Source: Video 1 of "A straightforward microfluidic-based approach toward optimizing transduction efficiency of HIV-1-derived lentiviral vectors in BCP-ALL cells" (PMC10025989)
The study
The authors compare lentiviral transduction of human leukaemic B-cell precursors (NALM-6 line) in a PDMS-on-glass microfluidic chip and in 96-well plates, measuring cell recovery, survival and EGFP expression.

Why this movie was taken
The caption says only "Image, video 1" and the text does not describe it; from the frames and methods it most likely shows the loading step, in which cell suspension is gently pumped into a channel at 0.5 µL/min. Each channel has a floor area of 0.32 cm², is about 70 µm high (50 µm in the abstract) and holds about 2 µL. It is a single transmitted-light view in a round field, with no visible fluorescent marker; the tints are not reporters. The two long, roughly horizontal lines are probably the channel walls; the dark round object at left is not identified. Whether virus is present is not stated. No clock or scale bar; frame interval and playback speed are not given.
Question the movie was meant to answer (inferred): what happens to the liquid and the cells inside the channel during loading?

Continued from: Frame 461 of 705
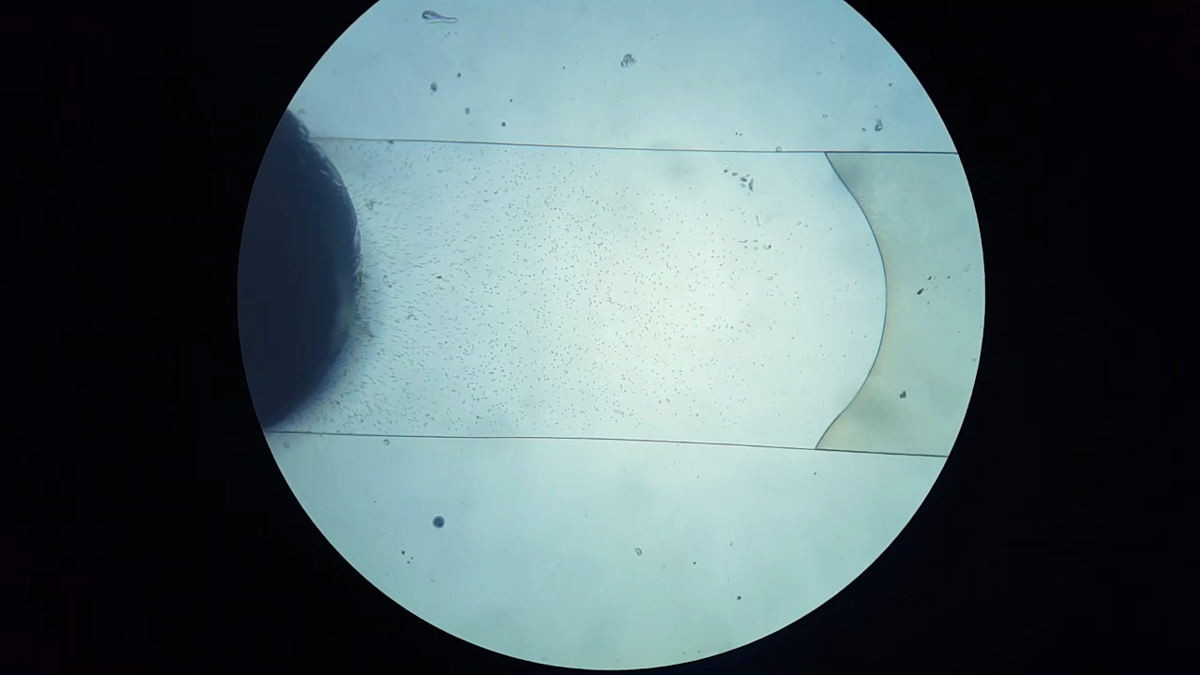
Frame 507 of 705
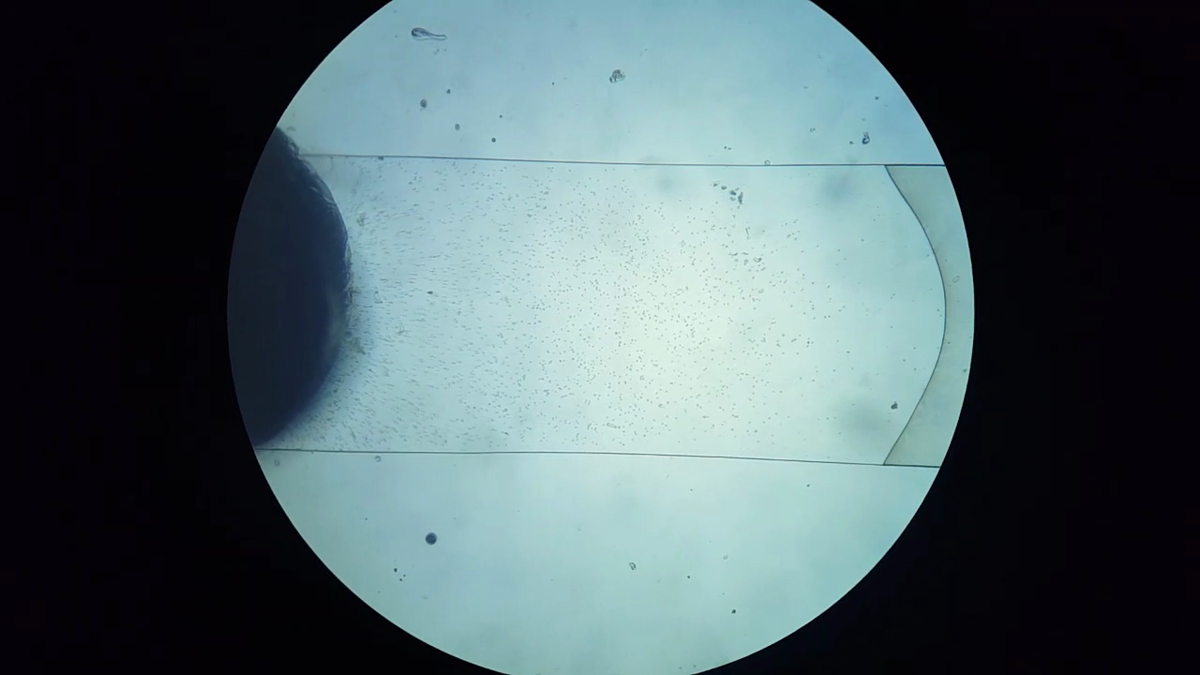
The pumped suspension fills the channel at an unchanged pace, and the probable NALM-6 cells still fall slightly behind it. Measured against stuck specks, the meniscus centre and upper edge advance by about 23% of the channel width and the lower edge by about 25%. The edge of the denser cell field moves past the clumps but covers only about 17%, so the sparse zone grows to well over half a channel width. A typical cell moves at about 80% of the pace of the front, whereas the fastest tenth outrun it. This spread favours slow transport of many cells near the floor or roof, although a cell-poor first volume could add to the gap.

Residue responds in two ways. A large speck near the lower wall briefly dents the front, then stays put as liquid passes it. Dark specks near mid-channel vanish once the meniscus reaches them; the largest shrinks to small remnants that ride on the front for a few frames. It probably dissolved or broke up, with some lifted by surface tension, although wetting alone also makes residue fainter. Not all residue is firmly attached.

Cells near the port keep moving outward, indicating continued inflow.

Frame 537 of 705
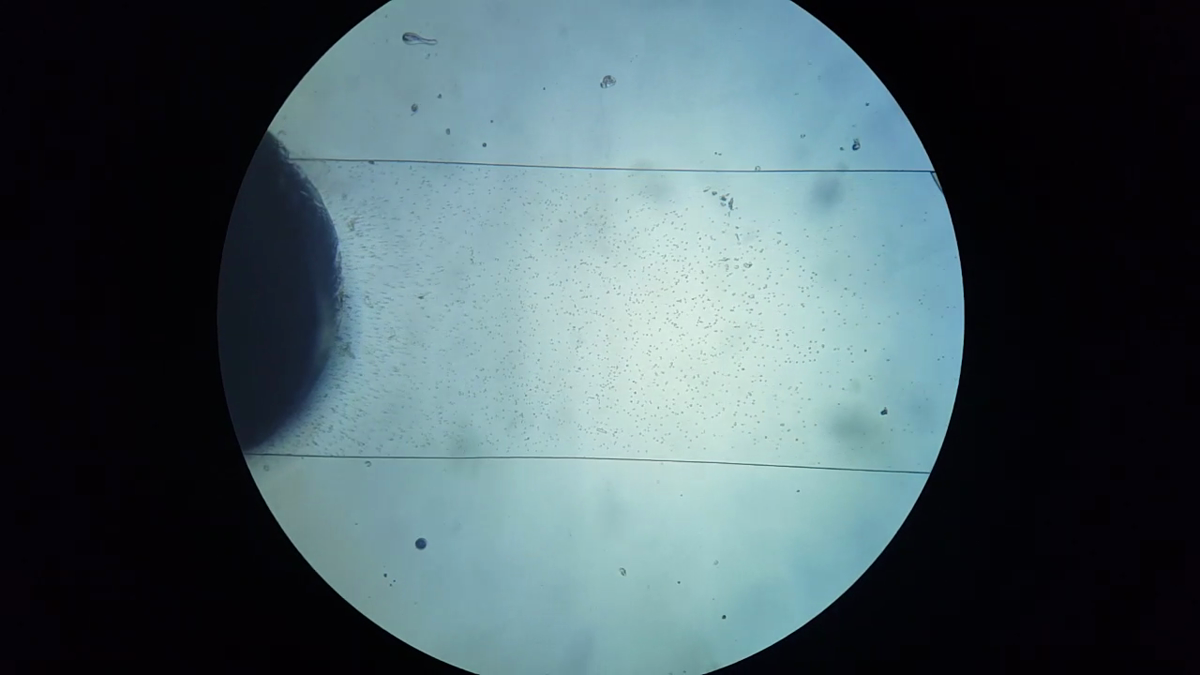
The pumped suspension has now wetted nearly all of the visible channel. Measured against stuck specks, both edges of the meniscus advance by about 20% of the channel width, roughly a quarter to a third faster than before. The centre leaves the view first, and only a small pocket of air remains at the upper wall. The front therefore still bulges forward, as expected when pumping pushes medium over poorly wetting walls. No new pinning is visible.

The probable NALM-6 cells continue downstream as passive cargo, and the fastest of them speed up together with the front, so the flow itself has quickened. The denser field now extends beyond the clumps, its edge having moved nearly as far as the liquid, and scattered cells are close to the far limit of the view. With the centre of the front out of sight, the full length of the sparse zone can no longer be measured.

Cells near the port still move outward, so inflow continues and they have not yet settled there. The clumps stay fixed beneath or beside the moving cells.

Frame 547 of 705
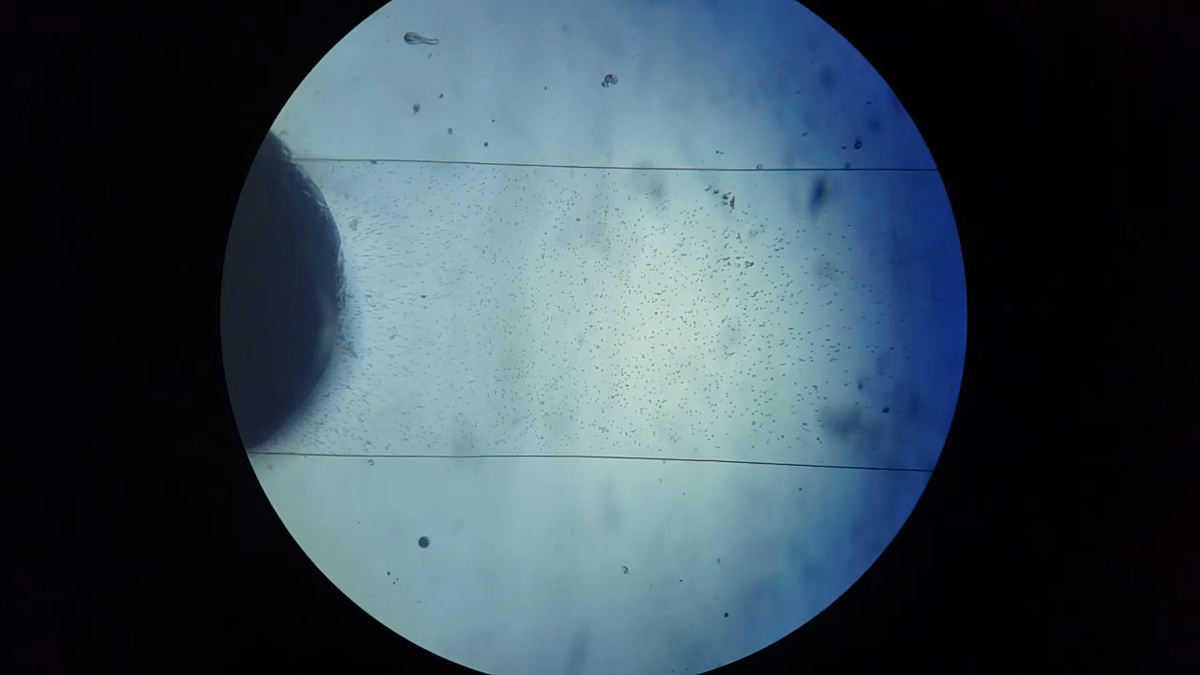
The pumped suspension has now filled the whole visible channel: the last air pocket at the upper wall disappears within the first few frames, and no bubble is left behind. The probable NALM-6 cells keep drifting downstream past the fixed clumps, so inflow continues although the meniscus can no longer show it.

Two neighbouring particles near mid-channel, compared with a stuck speck, appear to move at different speeds, the rear one about twice as fast, so it closes on the other. Such differences are general here: the fastest mid-channel cells travel more than twice as far per frame as the slowest. Medium in a shallow channel flows fastest at mid-depth and slowest at floor and roof, so they probably ride at different heights. This supports the idea that cells near the floor travel more slowly, and means cells spread along the channel as they go.

Scattered cells reach the far limit of the view before the light dims there late in the interval and hides some of them. In the shaded part a few cells look slightly dash-like, but most keep their shape, so the cells need not be stretched.

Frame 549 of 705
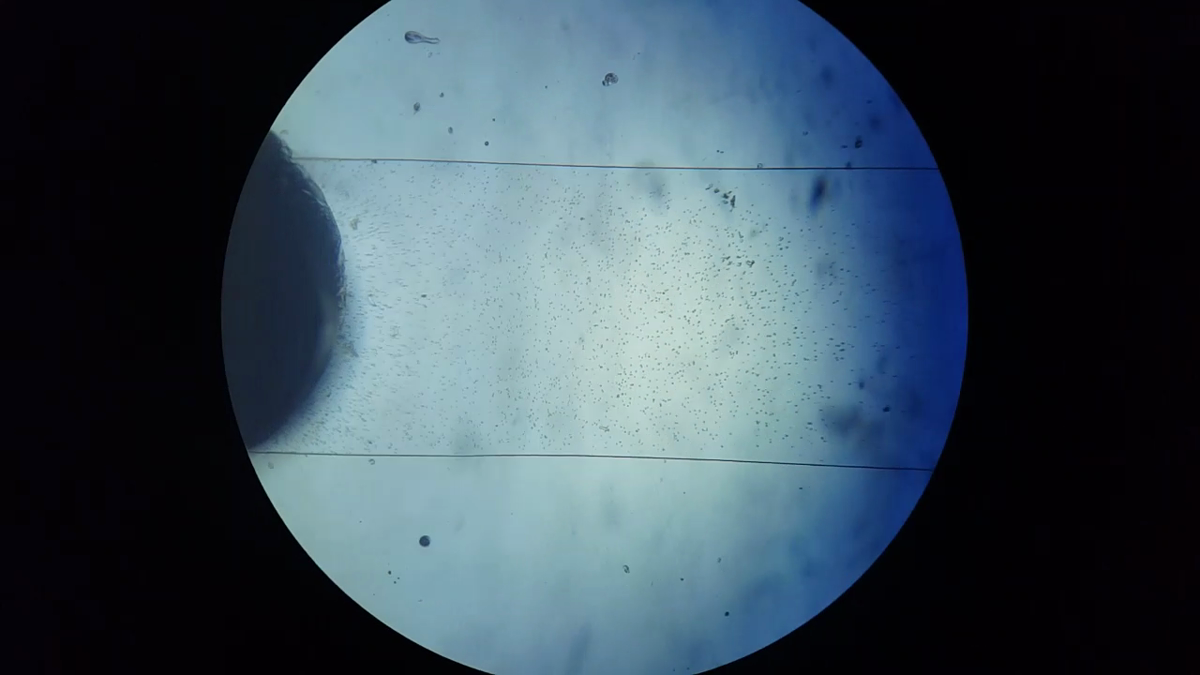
The pumped medium is still carrying the probable NALM-6 cells out of the port, and two frames are too short for their distribution to change. Cells near the port shift downstream by amounts from almost nothing to about 1.5% of the channel width, so fresh suspension is probably still entering and most cells have not come to rest there. Farther down the channel, cells move by about 1% and keep their rounded shape. The far limit of the view is now so dark that the scattered cells there can hardly be seen, which is a loss of light and not of cells.

One dark particle just downstream of the port keeps its place relative to the stuck specks, despite the cells moving around it. It is probably attached to a surface, either as residue or as a small cell clump; one particle does not show that cells in general are settling. The material on the port rim also stays put, with no clear sign of cells building up there.

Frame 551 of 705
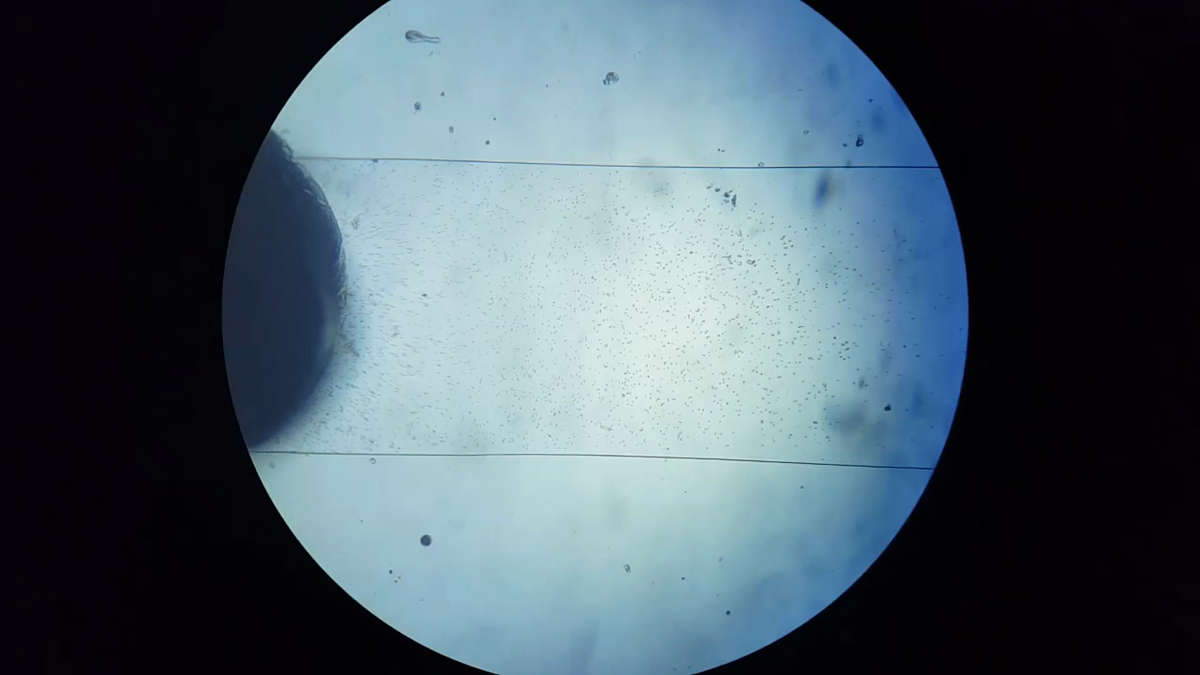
The probable NALM-6 cells are still being carried down the filled channel. A recognisable small group near the far end moves downstream by roughly 1-2% of the channel width relative to the stuck specks, about the pace of the meniscus before it left view. These cells are therefore still suspended in moving medium rather than settled and attached.

Scattered cells become visible again right up to the far limit of the view. At this pace they cannot have crossed that region in two frames; returning light has most likely revealed cells that the preceding dimming had hidden. They remain far fewer than the cells beside the clumps, so the sparse leading zone is real and cell delivery still lags the liquid.

Cells near the port also shift downstream, so inflow probably continues. The dark particle there again stays put, supporting attachment to a surface.

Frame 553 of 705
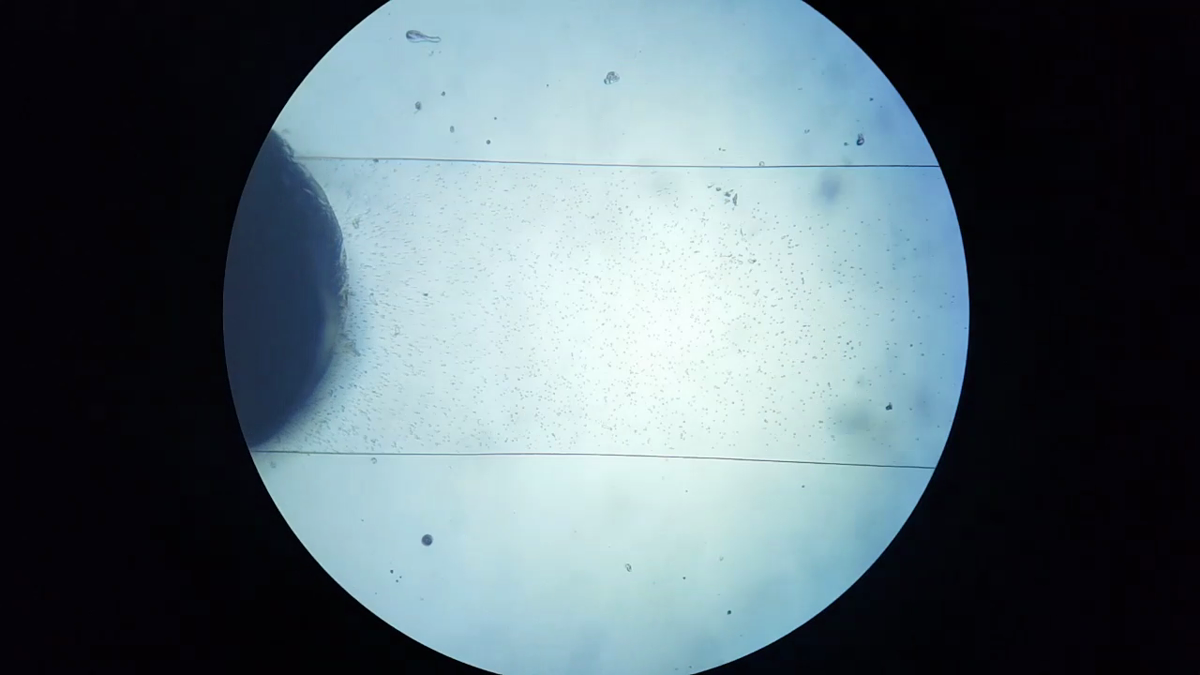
The probable NALM-6 cells are still riding the pumped medium down the filled channel, and little else changes. Near the far end, the recognisable small group moves downstream by about 1% of the channel width relative to the stuck speck beside it. A darker cell just ahead of it seems to move slightly farther, about 1.5%. The difference is close to the limit of measurement, but it agrees with cells riding at different heights in a shallow flow.

Scattered cells are still visible right up to the far limit of the view, but they stay much sparser than cells farther back. Mid-channel cells look fainter as the image brightens, so this gives no evidence of fewer or stretched cells. Cells near the port still shift downstream, while the clumps and the dark particle near it stay put, so inflow probably continues past fixed residue.

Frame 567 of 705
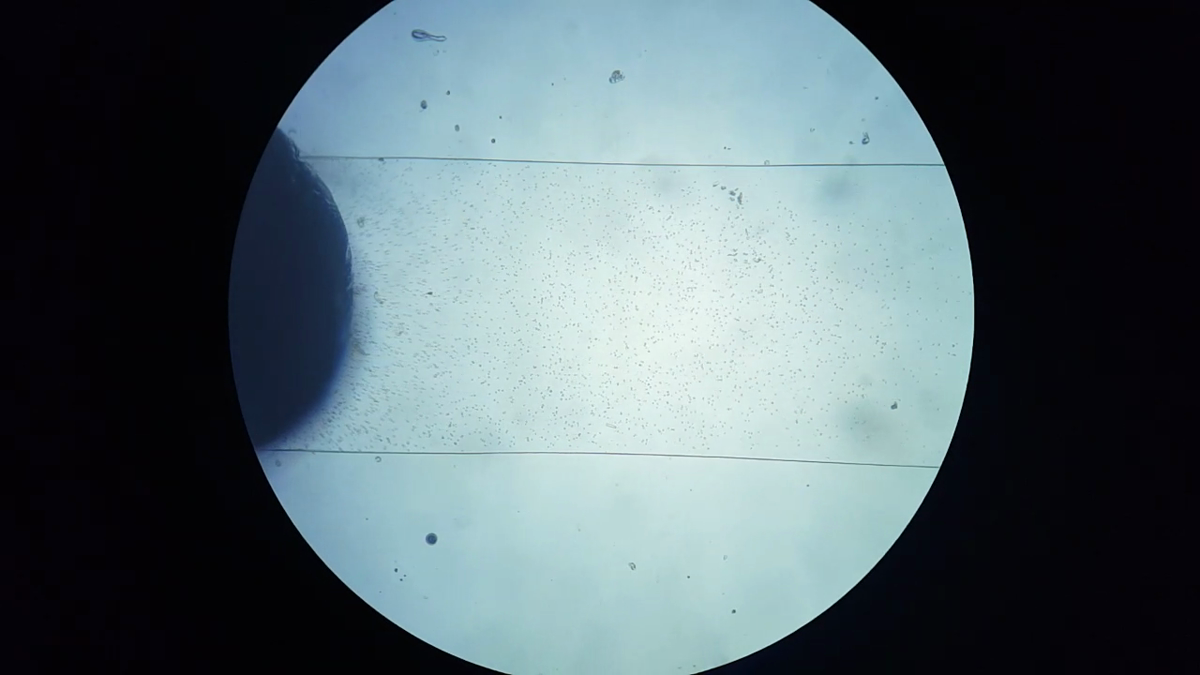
The pumped medium keeps carrying the probable NALM-6 cells down the filled channel, and these cells clearly travel at different speeds. Relative to the stuck speck beside them, the recognisable small group moves downstream by about 10% of the channel width and the darker cell ahead of it by about 12%, both steadily. The gap between them widens, which strengthens the earlier borderline sign of cells riding at different heights. Many neighbours are slower still, covering only about 5-7%.

The group and the darker cell both outpace the meniscus as it left view, which covered roughly 9% of the channel width in the same number of frames at most. In shallow-channel flow generally, liquid at mid-depth moves about 1.5 times faster than average, so these cells are probably well above the floor, although a modest rise in flow could also explain this. Such cells would eventually narrow any cell-poor zone.

Cells near the port keep moving away from it, so inflow continues, while the clumps and the dark particle stay fixed. The sharper cells mid-channel follow the dimmer illumination and do not show settling.

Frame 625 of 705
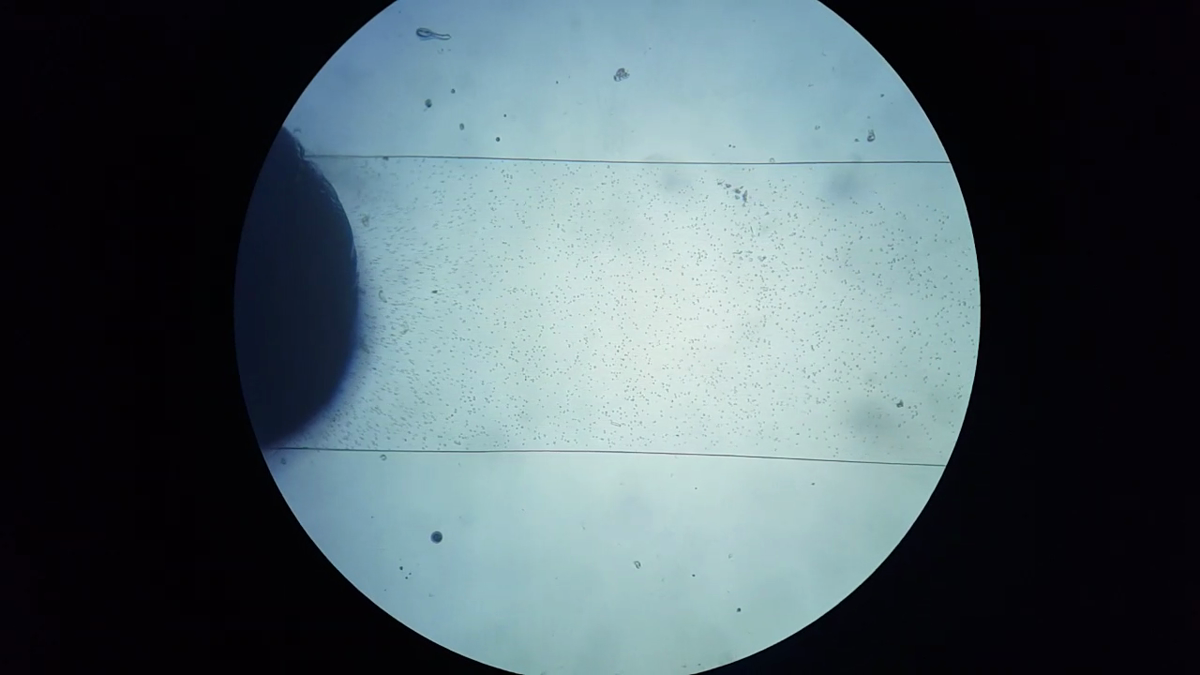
The pumped medium has carried the denser population of probable NALM-6 cells to the far limit of the view, so cell delivery has now caught up with earlier liquid delivery along the visible channel. Near the far end, where only scattered cells lay before, cells accumulate steadily. Measured against the stuck specks, the edge of the denser field advances by at least a third of a channel width before leaving the view, about the pace of the fast cells tracked earlier. This fits cells riding with the flow rather than settling in place.

The light does not brighten as this region fills, so the cells really arrived, and the sparse leading zone before them was genuine.

A strip beside the upper wall remains poor in cells toward the far end, with roughly a third as many as an equal strip at mid-width. Drag slows liquid close to a side wall, which could delay cells there, although shading may hide some. Cells near the port still move outward at much the same pace as before, so inflow continues past the fixed clumps.

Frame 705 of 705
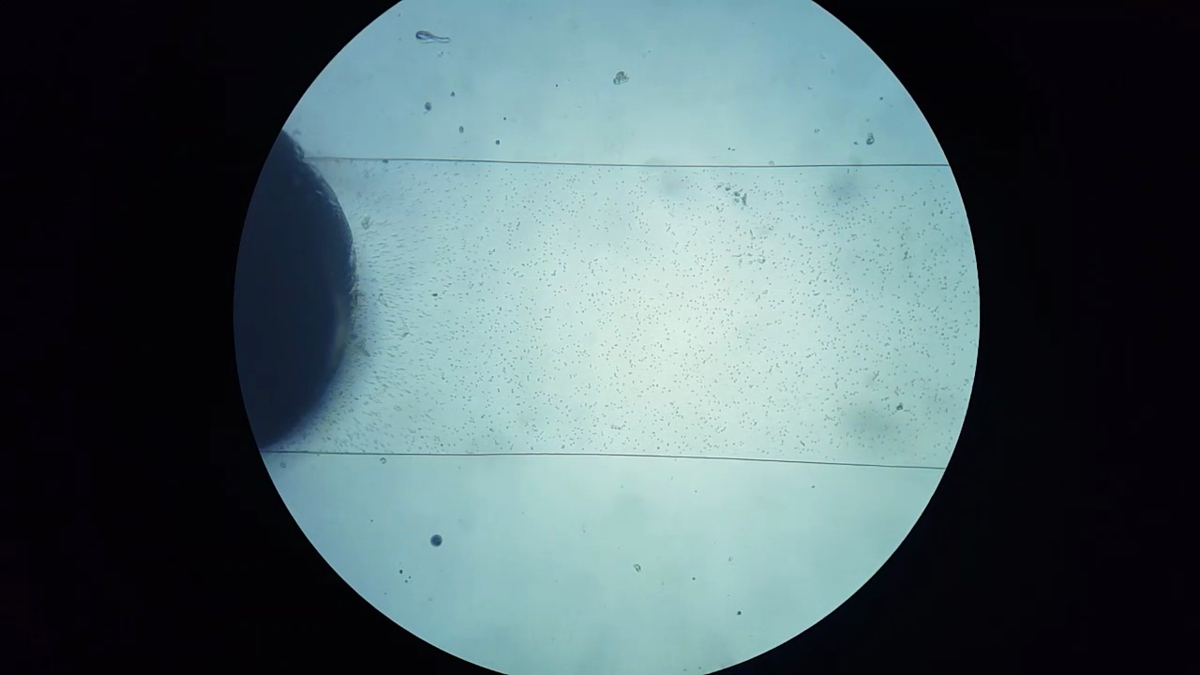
The pumped medium is still delivering probable NALM-6 cells when the movie ends, and they now occupy the visible channel from port to far limit. The far end gains more cells, including in the formerly sparse strip beside the upper wall, where they more than double. Late arrival there fits drag delaying cells near a side wall, though the changed lighting may also reveal some. Midway along the channel, cell density changes little, so arrivals and departures are probably now close to balanced.

Cells near the port keep moving outward to the end, at about 4-5% of the channel width per ten frames for a typical cell, and those downstream travel at a similar pace. The fastest tenth still move more than twice as fast as the slowest, so cells remain suspended at what are probably different heights. The material on the port rim looks sharper but stays in place, so it is not good evidence of cells piling up.

Loading has therefore evened out an initially cell-poor channel, which should make virus-to-cell ratios more uniform if virus is added. The movie stops before inflow ceases, so it does not show final settling, survival or transduction.

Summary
Pumping, not cell movement, distributes the probable NALM-6 cells: medium displaces air from a shallow channel and carries these suspended blood-lineage cells as passive cargo. Times are frame numbers because the frame interval is unknown. At frame 1, cells lie near the port behind a curved meniscus. The meniscus then speeds up more than fourfold, from about 1% of the channel width per ten frames to about 5% by frames 400-500, perhaps as pump pressure builds. Most cells lag it, so the sparse leading zone grows from just over a tenth of the channel width to more than half by 507. Residue briefly pins and kinks the front around frames 383-401, but it is even again by 461, and some dry residue vanishes on wetting. The visible channel is full by 547, with no bubble left. Neighbouring cells travel at different speeds throughout, probably because they ride at different heights. By 625 the denser population reaches the far limit, and by 705 cells occupy the whole visible channel. Cells near the port still move outward, so inflow continues to the end. Their streaked look there is probably optical. No division, death, final settling or transduction is resolved.

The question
The movie answers the inferred question partly. It clearly shows liquid filling the visible channel without trapping a lasting bubble (frames 1, 373, 461 and 547), and cells following passively. Cell delivery first lags: cells are sparse behind the front at 373 and 461, and reach the far end in numbers only by 625-705. Dimming at 547-549 briefly hides scattered cells near the far limit, but the lag is seen under steady light too. Its cause is not settled: while the front is in view, typical cells away from the port move at roughly 70-80% of its pace, which favours slow transport near floor or roof, but a cell-poor first volume could add to it. Cell identity is inferred, and the movie cannot show actual flow rate, final settling, recovery, survival, virus contact or EGFP expression.

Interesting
1. Medium outruns the cells while the channel fills, and a strip beside the upper wall fills late. If loading stopped then, local virus-to-cell ratios would probably vary. I am confident of the lag, less so of the strip because of shading. Test: count cells along the channel under constant light after stopping at set volumes, with mixed versus settled input suspension, then map EGFP.

2. Neighbouring cells move at different speeds: about 10% versus 12% of the channel width for two followed over frames 553-567, and more than twofold between the fastest and slowest tenths by the end. They may occupy different heights and so experience different shear and settling times. I am confident of the speed difference, but height is a guess. Test: track dyed cells with confocal imaging or a focus series, alongside cell-sized beads.

3. One particle near the port stays fixed from frame 1 to 705 while cells move past it. It could be debris or an attached cell clump; if cells attach, recovery could fall. Attachment is likely, identity unknown. Test: use nuclear and viability dyes, compare coated with uncoated chips, and count cells left after flushing.

